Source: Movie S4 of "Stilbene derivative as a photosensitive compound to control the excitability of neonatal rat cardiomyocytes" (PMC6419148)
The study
The authors apply c-TAB, a compound that changes from a trans to a cis form under near-UV light, to cultured layers of neonatal rat ventricular cardiomyocytes. They test what it does to excitation waves and ion currents, with and without UV and after washing.

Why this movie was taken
It appears to be the last of four movies (S1 to S4) on one experiment: control, 50 µM trans-c-TAB, UV on part of the layer, washout. The file caption gives only the movie number, so this match rests on file order. The layer had been given c-TAB, its right part was lit with UV (365 nm) for 1 min, and the compound was then washed out. Cells carry the calcium dye Fluo-4 (grey, brighter when calcium rises), seen at low magnification through a macro-view microscope. Single panel, no labels. The methods give 50 frames per second, but the frame interval of this file and the scale are not stated.

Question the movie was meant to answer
At this stage, is there any propagating calcium activity in the layer, and if so where, and does it differ between the UV-lit right part and the rest?

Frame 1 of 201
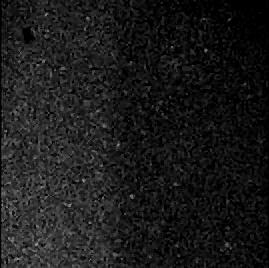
The preparation is a sheet of neonatal rat ventricular cardiomyocytes, normally joined by gap junctions so that excitation spreads from cell to cell. In such cells, sodium current drives the upstroke, L-type channels admit calcium, and ryanodine receptors release more from the sarcoplasmic reticulum. SERCA and sodium-calcium exchange then clear it. Fluo-4 follows that transient, so a propagating action potential should appear as a travelling band of brighter cells. The related photoswitch azoTAB suppresses excitability in its trans form and reversibly (PMC4807758); c-TAB is probably similar. After washout, the test is whether conduction returns, and whether cells on the UV-lit right differ from the rest.

At this moment Fluo-4 is brighter through the left part of the layer and dimmer on the right, with a fairly abrupt step near the middle. The recording of this field that should be the control shows nearly the same step, so it is neither the edge of a wave nor bleaching by UV; uneven dye loading or lighting is more likely. The movie does not mark where the UV ended, so the step is only an approximate border for the lit part. Scattered bright points are single cells with more calcium or more dye. The dark spot at upper left has no counterpart in the control, so cells may have detached there, or debris may cover them. Propagation is not yet shown.

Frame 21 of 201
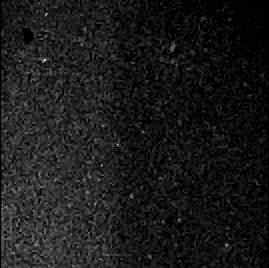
The cardiomyocyte layer shows no propagating calcium transient over this interval. Fluo-4 stays brighter on the left and dimmer on the right, and neither side rises or falls as a whole. A conducted front should move on through coupled cells, and the cells behind it should dim as SERCA and sodium-calcium exchange clear calcium. Neither happens, so the layer is at rest, and the fixed step says nothing about excitability on the right.

A few single cells do change without recruiting their neighbours. One low in the UV-lit part brightens steeply midway through the interval and stays bright for many frames, as a local calcium transient would. Calcium release therefore still works in at least one cell there, although this says nothing about conduction.

The quiet may simply be diastole between beats. If the file kept 50 frames per second, only about 0.4 s has passed, too short to conclude that conduction is still blocked after washout.

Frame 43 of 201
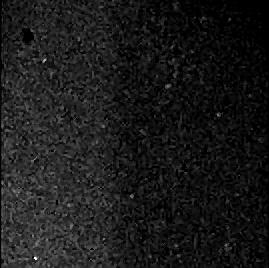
The cardiomyocyte layer stays at rest until the very end of this interval, when Fluo-4 may be starting to lift along the upper border between the dark gap and the step. The lift is faint and only a few frames old, so it needs the next frames to confirm it. Elsewhere neither side shows a band that rises or moves.

A cell near the lower left border brightens steeply in the second half of the interval to several times its resting signal and stays bright. Its neighbours do not follow, so this is a calcium transient confined to one cell. In the lower UV-lit part, the cell that brightened earlier decays gradually. Both look like spontaneous release in poorly coupled cells, or in cells too few to bring their resting neighbours to threshold.

In neonatal rat cultures a calcium transient usually lasts a few hundred milliseconds, so at 50 frames per second a passing wave should not have slipped between frames. That rate would make the quiet about 0.8 s, compatible with a diastolic pause.

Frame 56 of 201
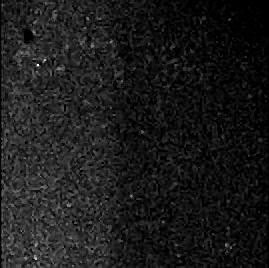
Cardiomyocytes along the upper border, outside the UV-lit part and toward the step, start a shared calcium rise, and it spreads across the upper layer to the dark gap. Fluo-4 lifts first at the upper border; about 7 to 10 frames later the cells beside and below the gap rise too, while the middle and lower layer stay at rest. The part of the border that rose first peaks within the interval and begins to fall.

Neighbouring groups rising in sequence fit excitation passing through gap junctions, with L-type entry triggering sarcoplasmic reticulum release. The wave therefore did not start at the gap. It probably entered from beyond the upper edge of the field, although a focus at the edge would look the same. One cell below the gap rises at the same time and becomes far brighter than its surroundings, probably because it holds more dye or releases more calcium.

On the right, a few cells at the step in the upper layer lift slightly, but no wave appears deeper in the UV-lit part.

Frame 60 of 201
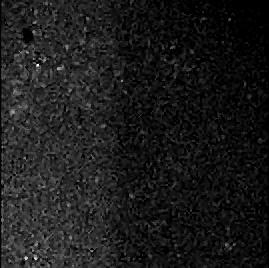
The calcium wave leaves the upper layer and moves down: cardiomyocytes along the left border below the dark gap now join, while Fluo-4 at the upper border near the step, where the wave first appeared, is falling. Two groups on the left brighten over successive frames and stay bright, and cells along the same level toward the step begin to follow. Activation moving on while the start recovers is what conduction through gap junctions should give, with SERCA and sodium-calcium exchange clearing calcium behind the front. Single cells look patchy, but averaged over neighbouring cells the rise is well above the resting fluctuation, so isolated releases are now unlikely.

The lower layer has not joined. A second cell near the lower left border brightens and stays bright, well ahead of the front and without recruiting neighbours, so it is firing by itself.

At the step, a small group of cells in the upper layer is raised. The faint patches deeper in the UV-lit part were there before the wave and do not advance.

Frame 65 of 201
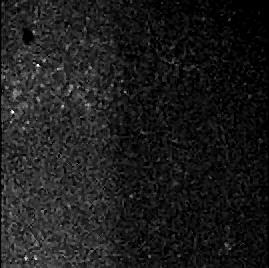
The calcium wave now forms a band across the upper-middle layer, from the left border to the step. Cells midway across brighten over successive frames and persist, and near the left border a few cells just below the brightest one light up after it. In this band Fluo-4 approaches 40 to 60% above its resting level. The upper border near the step has lost more than half of its rise, as expected if SERCA and sodium-calcium exchange are clearing calcium where the wave began; the cells around the dark gap are only now near their peak or just past it. The lower layer has not joined.

The band looks patchy cell by cell, probably because cells take up different amounts of dye, but it is continuous when neighbouring cells are taken together.

Beyond the step, the cells next to it in the upper-middle layer begin to rise at about the same level as the band. This is the first sign of the wave crossing the step. Farther into the UV-lit part the older patches stay where they were.

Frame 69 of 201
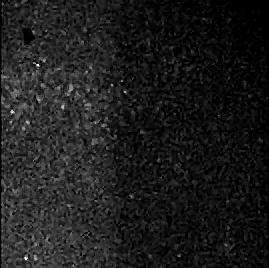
Excitation keeps moving down the cardiomyocyte layer outside the UV-lit part, now mainly on the side next to the step. There, cells below the earlier band brighten midway through the interval and form a tongue of activity by its end. Along the left border the bright cells persist, but the layer beneath them has not yet joined, so the front is tilted. Unequal coupling or excitability after washout could cause that.

The upper-middle layer is at or near its peak, while the upper border where the wave began is recovering, so the active band is broad: a cell's calcium outlasts the passage of the front.

Just beyond the step, cells in a narrow strip beside the upper-middle layer now rise clearly, a few frames after their neighbours on the brighter side. Excitation is therefore crossing the step here rather than stopping at it. Deeper in the UV-lit part no group rises above the resting fluctuation.

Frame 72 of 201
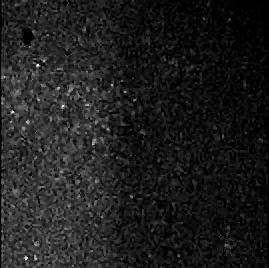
Excitation enters the lower half of the cardiomyocyte layer outside the UV-lit part. It advances fastest in the middle and toward the step, where cells stay bright and strengthen in every frame and others well below them light up next. The left border lags: just below the upper band its cells are not yet raised as a group, so the front is still tilted. The upper layer around the dark gap is declining, consistent with calcium clearance trailing the wave.

The newly active cells look sparse one by one, but the fluorescence between them lifts as well, so most of the sheet is taking part and the bright cells probably hold more dye.

Beyond the step, the narrow strip of cells next to the layer keeps rising at the upper-middle level, and single cells in it become distinct. The rise weakens with distance from the step. A patch deep in the lower UV-lit part varies as it did at rest, so it is more likely a steady dye-rich group than part of the wave.

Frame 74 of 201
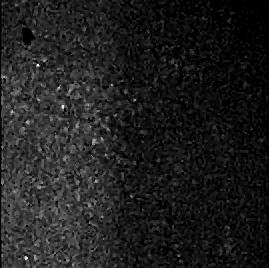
Excitation recruits most of the remaining lower layer outside the UV-lit part within these few frames. A patch between the step-side cells and the left border brightens and persists, cells below it strengthen where they stand, and the fluorescence between them lifts. Neighbours switching on in place as activity shifts downward fit gap-junction conduction with calcium release in each cell. The left border is only now reaching half of its rise, later than the centre at the same level, so the front remains tilted. The lower left corner has not joined.

In the upper layer, calcium is being cleared behind the wave, while the upper-middle layer is still high.

Beyond the step, the strip of cells next to it is rising at progressively lower levels, following the wave in the neighbouring layer by a few frames. Deeper in the UV-lit part nothing rises as a group, and the lower patch there only fluctuates around its resting level.

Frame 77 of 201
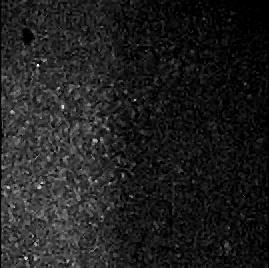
The calcium wave now occupies most of the middle and lower layer outside the UV-lit part, and the upper layer behind it is recovering. A pair of adjacent cells midway between the step and the left border brightens first and stays bright. A cell at the border beside them then rises, and a few cells farther down light up by the end. Fluo-4 also lifts between these cells, to roughly 40% above rest across the middle layer, so the rise involves the whole sheet, with bright cells simply holding more dye. The border side joins last, and the lower left corner is still at rest, as a tilted front would leave it. The layer around the dark gap is dimmer, as SERCA and sodium-calcium exchange would produce.

Beyond the step, the adjacent strip is raised through the upper-middle levels, with a fractional rise similar to that of the neighbouring layer. Excitation therefore reaches a short way past the step. Farther in, the rise falls to the size of resting fluctuation, and the deep lower patch stays in place without any path linking it to the wave.

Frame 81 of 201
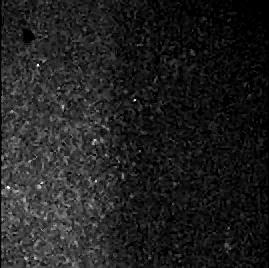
The calcium wave has its trailing edge moving down the layer outside the UV-lit part: the upper-middle layer is now recovering, the middle is just past its peak, and the lower layer is near its peak. Two bright cells in the upper-middle layer, one near the left border and one midway to the step, fade steadily. SERCA and sodium-calcium exchange are probably outpacing release there. Lower down, the border cell that joined late brightens further. Recovery following the same path as activation strongly favours a conducted wave over unrelated releases. From the first rise at the upper border to the lower layer took about 30 to 35 frames, or 0.6 to 0.7 s if the file kept 50 frames per second.

Beyond the step, the cells of the upper strip are at their peak and those of the lower strip are still rising, so excitation follows the same downward course there, slightly late. The strip fades out with distance, and no front is seen deeper in the UV-lit part, where the lower patch stays as it was.

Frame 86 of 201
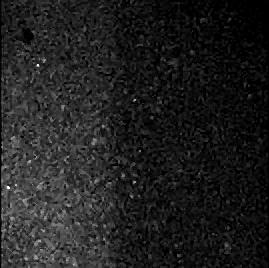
The calcium wave begins to leave the layer outside the UV-lit part. The upper-middle layer has lost half of its rise, the bright pair midway between step and border fades over successive frames, and the middle layer declines, so SERCA and sodium-calcium exchange probably now outpace release there. The lower layer is at its peak or just past it, and the lower left corner is only starting to rise, so the tilted front has not yet finished its passage. The border cell is at the top of its own transient and dims a little later than the pair, as expected for a cell that joined later.

Just beyond the step, the upper strip starts to recover, while cells lower in it brighten, one of them steeply in the last frames. They follow the neighbouring layer by roughly ten frames. In the control recording of this field, cells at the same distance beyond the step also rise late, so the delay need not be a drug or UV effect. Nothing deeper rises as a group.

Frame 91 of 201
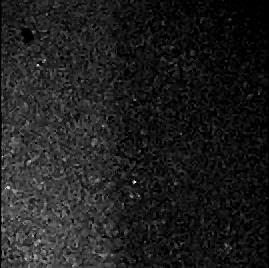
The calcium wave reaches the lower left corner, the last part of the layer outside the UV-lit part to join, while the middle layer loses half of its rise. Fluo-4 in the corner climbs through this interval, about 45 frames after the first rise at the upper border. Above it, calcium removal now exceeds release across most of the region. The bright border cell begins to dim, and its small neighbour disappears earlier.

Just beyond the step, the upper bright cell is fading, while a cell well below it strengthens early and stays bright, with two cells beneath it. One of these was already bright before the wave. The upper and lower cells rose in the same order as the neighbouring layer, a little later, and the strip around them rose too, so this is the wave's own downward passage along the margin rather than separate local releases. Deeper in the UV-lit part no group follows. In the control recording of this field the wave also fades to undetectable at about this distance past the step, so the silence there is not evidence of a UV effect.

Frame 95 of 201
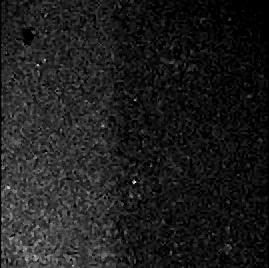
The cardiomyocytes outside the UV-lit part continue to relax, except in the lower left corner, which is still rising toward its peak. Midway down the layer, an elongated cell inside the left border fades, and Fluo-4 around it declines, as expected if SERCA and sodium-calcium exchange now dominate over release. Recovery keeps the order of activation, with the top first and the corner last. The gradual fall contrasts with the quicker recruitment of cells, which suits a calcium transient: release is fast and removal slow. At any one place the signal stays above half of its peak for about 22 frames, or 0.4 s at 50 frames per second. The bright border cell is now dimming too, in step with its surroundings.

Just beyond the step, the lower bright cell is at its peak and the cells beneath it begin to fade, so the margin is the next part to recover. The upper and deep lower patches in the UV-lit part stay in place, and no new excitation follows the wave on either side.

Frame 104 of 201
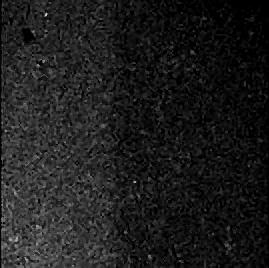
The calcium wave ends its passage outside the UV-lit part: the lower layer loses more than half of its rise, and only the lower left corner is still high. That corner reaches its peak midway through this interval, last of all, so the small bright group at the bottom of the border is the tail of the wave rather than damaged cells. The bright border cell fades over the first frames and merges with its neighbours, having followed the time course of the layer around it.

Above the dark gap, one cell brightens in the first half and stays bright. Its neighbours, which recovered long before, do not follow. This is a second kind of event, a calcium transient confined to one cell, and no second wave is shown.

Just beyond the step, the lower bright cell falls to half of its peak and the two beneath it fade, so the margin recovers on about the same schedule as the layer. The upper patches farther into the UV-lit part stay in place without a front.

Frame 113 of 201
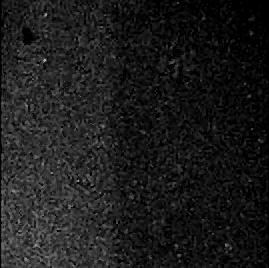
The cardiomyocytes outside the UV-lit part finish relaxing, and no second wave starts. Fluo-4 drifts lower through the bottom of the layer, and the bright group low on the border fades, so the corner the wave reached last is also the last to clear its calcium. The layer is still a few percent above its level before the wave, as a slow final phase of calcium removal would leave it. Midway between border and step, a small spot brightens around mid-interval and then weakens without recruiting neighbours, so it is at most a local release and may be noise. The cell above the dark gap stays raised but starts nothing.

Just beyond the step, the last bright cell fades early and the margin settles with the layer. Farther into the UV-lit part, the upper and deep lower patches persist in place, with no ordered spread between them. The next beat, if one comes, would show whether the margin strip is the true limit of conduction.

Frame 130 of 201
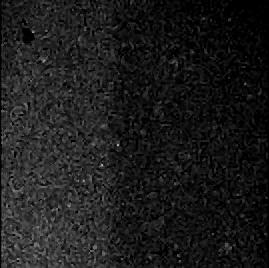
The cardiomyocyte layer remains in diastole, and no second wave starts. Outside the UV-lit part, Fluo-4 stays near its post-wave low or drifts slightly lower, as expected when calcium removal roughly balances resting leak. The bright cell above the dark gap fades toward rest, so it was a single-cell transient rather than a dye-rich or damaged cell.

At the step, two single cells brighten within a few frames of each other, to several times their resting signal, and stay bright. Neither recruits neighbours, and the cells between them stay dark, so their near-coincidence need not mean that they are coupled. They could be myocytes releasing calcium without reaching threshold in the sheet, or non-myocytes.

Within the UV-lit part, the upper and deep lower patches stay in place, which favours steady dye-rich cells. Nearly 90 frames have passed since the wave began, or about 1.7 s at 50 frames per second. In the control recording of this field waves came about every 140 frames, so a pause of this length is not yet evidence of block.

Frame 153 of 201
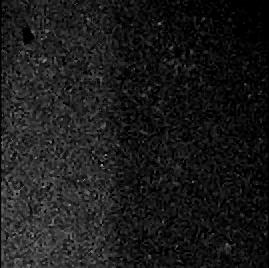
The cardiomyocyte layer stays in diastole, with no second wave on either side of the step. Outside the UV-lit part, Fluo-4 stays low and even, drifting slightly lower at most, so calcium removal and resting leak remain near balance.

Of the two bright cells at the step, the upper decays after about mid-interval while the lower is still bright at the end. Each keeps its own time course, rising steeply and decaying slowly, so they are independent single-cell transients and not parts of a conducted event. They last about 30 to 45 frames, clearly longer than the roughly 22 frames of the wave's transient, which also sets them apart from an action potential passing through the sheet. A faint point beside the lower one is seen only at the end, too briefly to count as recruitment.

Within the UV-lit part, one upper spot brightens in the second half without recruiting neighbours, and the deep lower patch remains in place. About 110 frames have passed since the wave began, or 2.2 s at 50 frames per second, so the layer is beating slowly or irregularly.

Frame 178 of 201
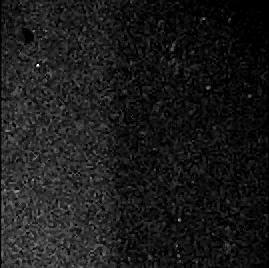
The cardiomyocyte layer remains in diastole, with no second calcium wave. Outside the UV-lit part, Fluo-4 stays low and shows no ordered rise or fall. One cell below the dark gap brightens steeply within the first few frames and stays bright. It is the same cell that became very bright when the wave passed there, but this time its neighbours do not follow, probably because a single cell supplies too little current to bring the resting cells coupled to it to threshold. It can therefore release calcium without a wave. The lower bright cell at the step decays and is gone by the end, so it started nothing.

Within the UV-lit part, two separate cells brighten around mid-interval or soon after and persist, one in the upper layer and one low down, without any path between them. The lower one also fired early in the recording. These cells can still raise their calcium, so silence of the surrounding layer does not mean that every cell there is inert. The deep lower patch is fainter but still in place. About 135 frames have passed since the wave began, or 2.7 s at 50 frames per second, close to the usual interval in the control recording of this field.

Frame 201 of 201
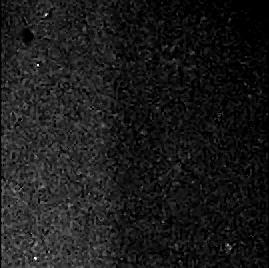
The cardiomyocyte layer ends the recording in diastole, with no second wave. Outside the UV-lit part, Fluo-4 stays low, while two single cells brighten one after the other, first near the bottom of the left border and then above the dark gap. Both fired earlier at the same places, about 150 and 95 frames before, and rise to about the same height as then. This is repeated calcium release by individual cells, each on its own schedule, and neighbours still do not follow. The cell below the gap dims only slowly.

Within the UV-lit part, the two cells from the last interval fade as their transients end, and the deep lower patch becomes clearer in place.

Overall, the movie shows one conducted wave moving down the layer outside the UV-lit part and a short way past the step. Deeper in the lit part no wave is detectable, but the control recording of this field shows the same fall-off, so this is not evidence of a lasting UV effect. No second beat follows in about 160 frames from the start of the first, 3.2 s at 50 frames per second, somewhat longer than the usual interval in the control.

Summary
Neonatal rat cardiomyocytes conduct excitation through gap junctions. Each action potential opens L-type channels and triggers sarcoplasmic reticulum release, which Fluo-4 reports. SERCA and sodium-calcium exchange then remove the calcium.

The layer was at rest until about frame 42, when cells at the upper border, between the dark gap and the step, began to brighten. The rise spread to the gap by frames 50–55, crossed the upper-middle layer at 60, the middle at about 71 and the lower layer at 75, and reached the lower left corner last, at about 88. Taken over groups of cells it was a continuous front, with Fluo-4 rising 30–60% above rest in most places. From the upper border to the lower layer took 30–35 frames, and to the corner about 45 (0.6–0.7 s and 0.9 s if the file kept 50 frames per second). Recovery followed the same path: half complete at the upper border by 62, in the middle by 92, in the lower layer by 99 and in the corner by 110–116. Each place stayed above half of its peak for about 22 frames.

From frame 113 to 201 the layer stayed in diastole. Single cells on both sides fired slow transients that recruited no neighbours.

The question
Yes, activity propagates: one calcium wave crossed the whole layer outside the UV-lit part, from top to bottom, and entered a narrow strip beyond the step. In that strip Fluo-4 rose about 30–40%, similar to the neighbouring layer, a few frames to about ten frames later. Farther into the UV-lit part no wave rose clearly above resting fluctuation.

That difference cannot be blamed on UV. If file order is right, S1 is the control of this same field, and there too the wave fades out at about the same distance past the step. The step itself is also present there, so it is not UV bleaching, and it need not mark the edge of the lit area. The other recordings do support recovery on washout: no wave was detected with c-TAB (S2); after UV (S3) waves were detected in the upper and middle layer but not in the lowest part, and hardly along the left border, both of which are active here. With a single wave and dim signal on the right, residual block deeper in the UV-lit part cannot be excluded.

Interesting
1. The wave ran from top to bottom, whereas in the control it appeared first in the middle and lower layer and reached the top later. The site that drives the field has probably changed, or the wave came from outside it; S1 and S3 show an electrode-like tip in the field that is absent here. I have high confidence in the direction and low confidence in the cause. A wider field and pacing from a known site would test it.

2. The wave enters the strip beyond the step late and fades within a short distance, here and in the control. This could be slow, failing conduction into poorly coupled or sparsely populated cells, or weak dye signal. Because it precedes treatment, a drug effect is unlikely. My confidence is moderate. Voltage dye, connexin staining and pacing on the right would separate these.

3. Individual cells fire calcium transients by themselves, including two in the UV-lit part. Several repeat after about 95–150 frames at the same height, and some last 30–50 frames, longer than the wave's transient. I have high confidence that they are real and repeat, because each rises steeply and decays slowly on its own schedule. Whether they are poorly coupled myocytes or non-myocytes is a guess; cell-type markers, ryanodine and gap-junction block would separate these.

